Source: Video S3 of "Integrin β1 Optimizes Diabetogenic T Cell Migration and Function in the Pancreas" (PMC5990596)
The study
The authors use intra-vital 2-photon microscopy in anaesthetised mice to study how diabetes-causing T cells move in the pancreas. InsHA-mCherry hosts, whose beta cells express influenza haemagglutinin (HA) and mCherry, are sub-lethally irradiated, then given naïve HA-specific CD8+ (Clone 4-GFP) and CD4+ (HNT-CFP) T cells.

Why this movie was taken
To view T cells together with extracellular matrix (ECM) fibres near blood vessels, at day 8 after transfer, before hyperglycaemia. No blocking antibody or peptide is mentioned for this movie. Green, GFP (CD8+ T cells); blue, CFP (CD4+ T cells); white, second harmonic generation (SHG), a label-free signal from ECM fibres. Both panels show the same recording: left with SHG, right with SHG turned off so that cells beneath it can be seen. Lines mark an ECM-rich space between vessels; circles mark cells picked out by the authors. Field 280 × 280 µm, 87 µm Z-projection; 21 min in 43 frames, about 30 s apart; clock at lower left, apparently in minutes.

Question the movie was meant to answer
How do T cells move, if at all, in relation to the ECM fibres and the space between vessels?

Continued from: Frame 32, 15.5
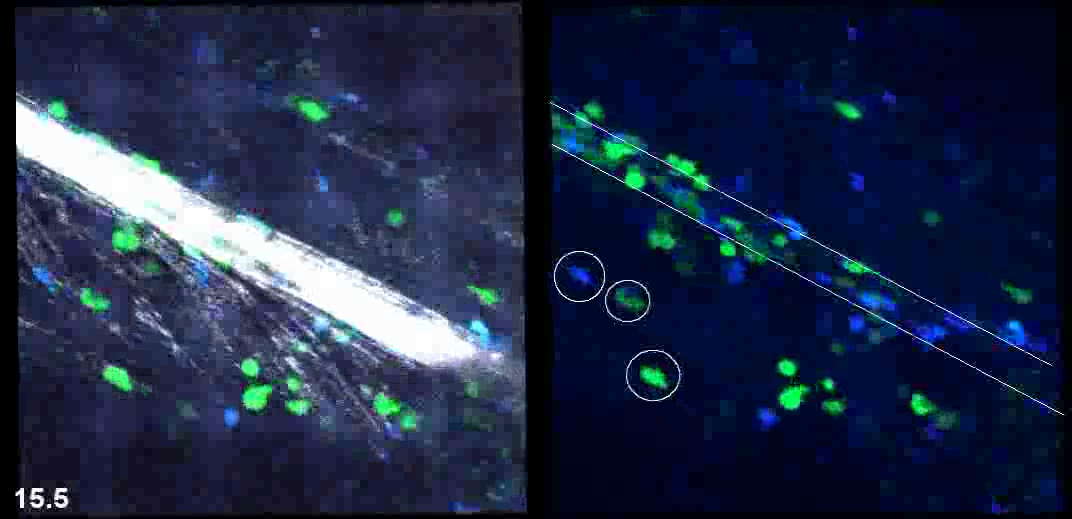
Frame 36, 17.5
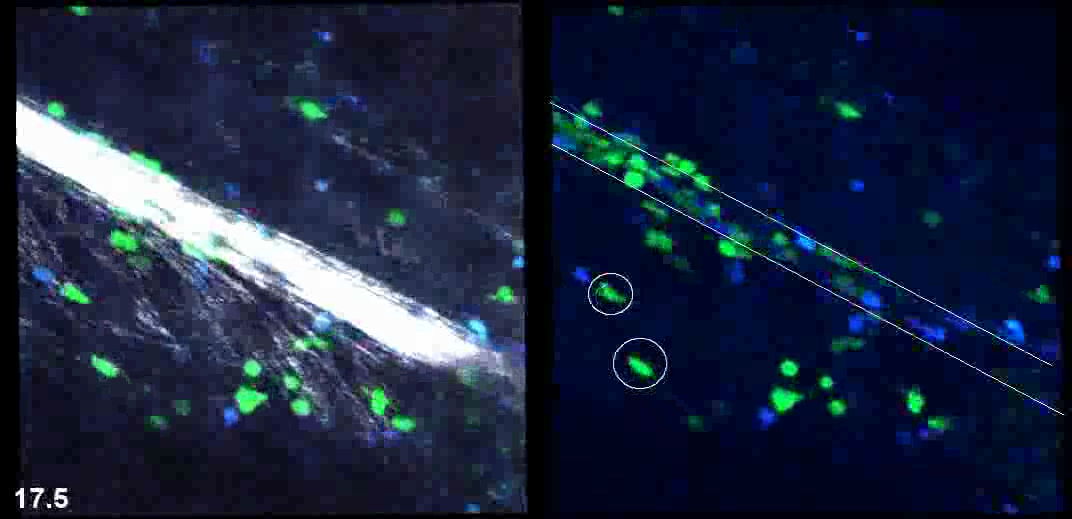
GFP+ CD8+ cells in the loose matrix keep crawling on the fibre-parallel heading while their circled CFP+ CD4+ companion stalls, so sharing a path does not mean sharing a pace. Over 2 min the two circled CD8+ cells cover about 9–12 µm, and the CD4+ cell barely 1 µm. The upper CD8+ cell, blunt at first, draws out into a spindle and closes on the CD4+ cell, beside which it had lain some minutes earlier. The lower one trails a thin strand, probably its retracting rear, confirming that it is polarised along its travel.

The parked CD8+ cluster stays in place, yet its largest cell grows pointed lobes and shifts about 4 µm toward a stationary CD4+ cell, the one that left it earlier, while a neighbour rounds up. These cells are probing rather than inert, and either antigen or confinement could hold them.

In the ECM-rich space, a CD4+ cell advances about 8 µm away from the crowded end. The CD8+ cell that came in from beyond the field also keeps that direction, roughly 14 µm, until it reaches a round CD8+ cell fixed at the margin, whereas several other CD8+ cells show little net movement. On the open side, one CD8+ cell moves about 10 µm in that same direction, but others remain still.

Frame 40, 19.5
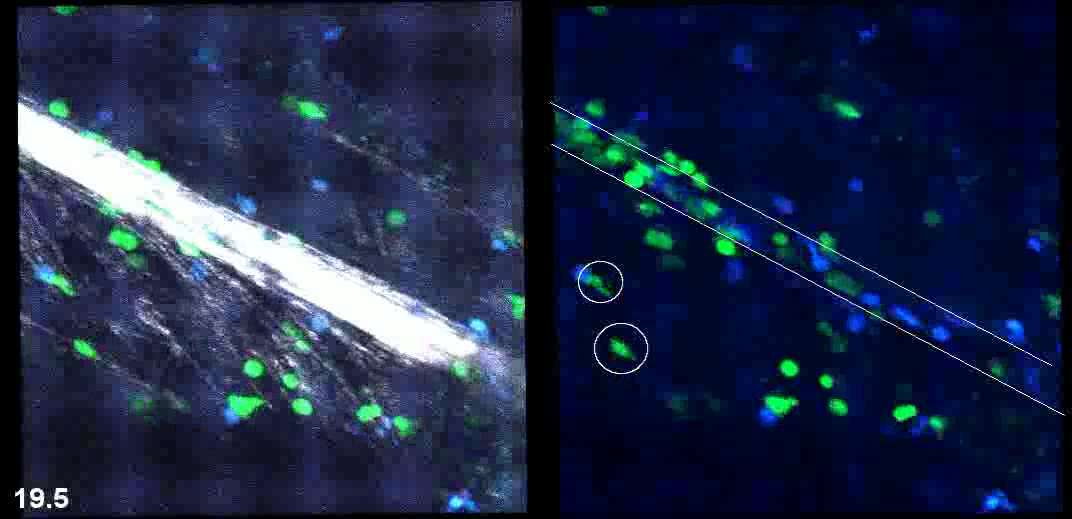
A circled GFP+ CD8+ cell now reaches its stalled CFP+ CD4+ companion by crawling up from behind, so this encounter, the second between these two cells, comes from unequal pace on a shared heading. It advances about 8–9 µm in 2 min, touches the nearly stationary CD4+ cell at around one minute and then overlaps it, with its narrow rear still trailing. It may be pausing to interact, or the two may only be stacked in depth. The lower circled CD8+ cell meets nothing and covers about 14 µm, its front broadening briefly as if trying new protrusions before it shortens.

Elsewhere in the loose matrix, a CD8+ cell rounds up, then stretches sideways and shifts about 7 µm from its neighbour, probably repolarising. Most of the parked CD8+ cluster barely moves, but its largest cell edges on and touches the stationary CD4+ cell, so this former pair also meets again. Return visits could reflect a shared antigen-presenting cell, or simply crowding.

In the ECM-rich space, a CD4+ cell advances about 8 µm away from the crowded end as a CD8+ cell on the same edge approaches from the other side. Other CD4+ cells ahead form a file along the axis, supporting fibre guidance. On the open side, a CD8+ and a CD4+ cell move in opposite directions.

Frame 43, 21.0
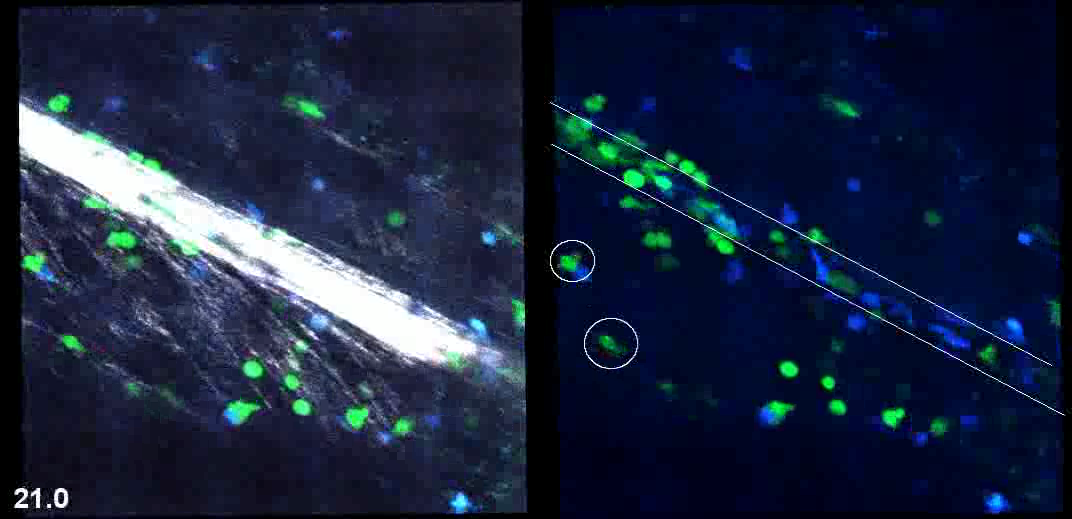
The circled GFP+ CD8+ cell crawls past its stalled CFP+ CD4+ companion, so the overlap I thought might be an interacting pause did not hold it. Its front emerges ahead while its tail still trails behind the CD4+ cell, then the rear retracts and the body rounds up, about 20 µm gained in 1.5 min. It may slide over the CD4+ cell or pass at another depth; a brief signal cannot be excluded. The lower circled CD8+ cell keeps the same heading (about 8 µm). In the parked CD8+ cluster, by contrast, the largest cell stays against its CD4+ partner and overlaps it more.

In the ECM-rich space, the file of CD4+ cells stretches from compact bodies into thin shapes along the axis, probably polarising between fibres, while a CD8+ cell moves about 9 µm toward the crowded end. On the open-side edge, a CD8+ cell and a CD4+ cell slip past each other in opposite directions, so one route serves both.

Overall, both subsets crawl parallel to dense and sparse fibres, at individual paces and in either direction, though mostly toward the CD8+-crowded end. Matrix guidance is strongly suggested, but only perturbing adhesion or chemokine signalling could establish its mechanism.

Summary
Effector T cells in this pancreas, day 8 and pre-hyperglycaemic, crawl one by one, probably by actin protrusion and rear contraction, along routes that follow the matrix. At clock 0, GFP+ CD8+ and CFP+ CD4+ cells already crowd the SHG-rich space, many stretched along its axis. From then on both subsets stream mainly toward the CD8+-crowded end, fastest up to about 6.0 (commonly 6–11 µm/min) and more slowly later. A minority always goes the other way: a CD8+ cell covers about 40 µm from 0 to 5.0, a CD4+ cell about 75 µm from 5.5 to 21.0, and a CD8+ cell enters through the crowded end from about 11.5 to 17.5. One CD8+ cell appears to travel about 100 µm with the stream.

In the looser matrix, cells of both subsets crawl roughly along the fibres toward the same side (5.0 to 21.0), each pausing and repolarising on its own schedule. Contacts form and dissolve (9.0–12.0), and a CD8+ cell passes a stalled CD4+ cell by 21.0, which fits searching more than stable arrest. Many other cells stay almost fixed. The parked CD8+ cluster opens out between 9.0 and 21.0 as its largest cell creeps away. The dense cable persists, so cell motion is not simply matrix flow.

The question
T cells do move, and many travel parallel to ECM fibres, both inside the space between vessels and along sparser fibres outside. Among 3-min path segments longer than 8 µm, about 80% inside the space and 60% on either side of it lie within 30° of the local fibre direction, against 33% expected by chance. Heading is biased too: about three to one toward the crowded end inside the space, 37 to 3 toward the same side in the loose matrix, but nearly even on the open side. Fibres can give an axis, but not by themselves this preferred direction, so a chemokine or other polarity cue is plausible. Segments from one cell are not independent, so these are descriptions rather than tests.

The answer is clear on alignment and partial on cause. Some cells cross the fibres or stay still, crowding hampers tracking, and the projection cannot prove fibre contact. The circles mark selected cells and vessels are unlabelled. In the study's companion recordings, CD8+ cells move less after RGD peptide than control peptide (median about 1 versus 2 µm/min) and after anti-β1 integrin than isotype (about 2 versus 5), one recording each. That supports integrin-dependent motility, not fibre guidance itself. In inflamed skin, CD4+ effectors also follow matrix fibres, and blocking fibronectin deposition slows them (PMC7393769).

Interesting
1. CD8+ cells accumulate at one end of the corridor: between clock 0 and 21.0 their signal rises there and falls to under half in the far half, whereas CD4+ cells, scarce at that end from the start, remain mostly beyond it. Opposite headings do not explain this, because both subsets move mainly toward that end; CD8+ cells may stop there more often, or CD4+ cells may leave the imaged depth. Confidence is low to moderate; 3D tracking in several mice, then chemokine-receptor blockade, would test it.

2. Several CD8+ cells stay rounded and almost fixed beside crawling neighbours from clock 0 to 21.0, including two at the corridor margin and a trio at its open-side edge. They could be antigen-arrested, trapped or dying. The parking is fairly certain, the cause unknown. Calcium or Nur77 reporters, MHC class I blockade and a death dye would separate these.

3. Two CD4+–CD8+ pairs meet twice. The large cluster cell overlaps a CD4+ cell from about 3.5 to 7.5, loses it, then creeps back and overlaps it again by 21.0; the circled CD8+ cell nears its CD4+ companion at about 9–11.5, turns away, and catches it again at 18.5. Both may be chance, or reflect a shared antigen-presenting cell: in fixed tissue of this model, about 27% of CD4+ and 9% of CD8+ cells lie in three-cell contacts with such cells (PMC5778106). Confidence is moderate for the re-meetings, low for the meaning; labelling antigen-presenting cells and comparing with randomised tracks would help.

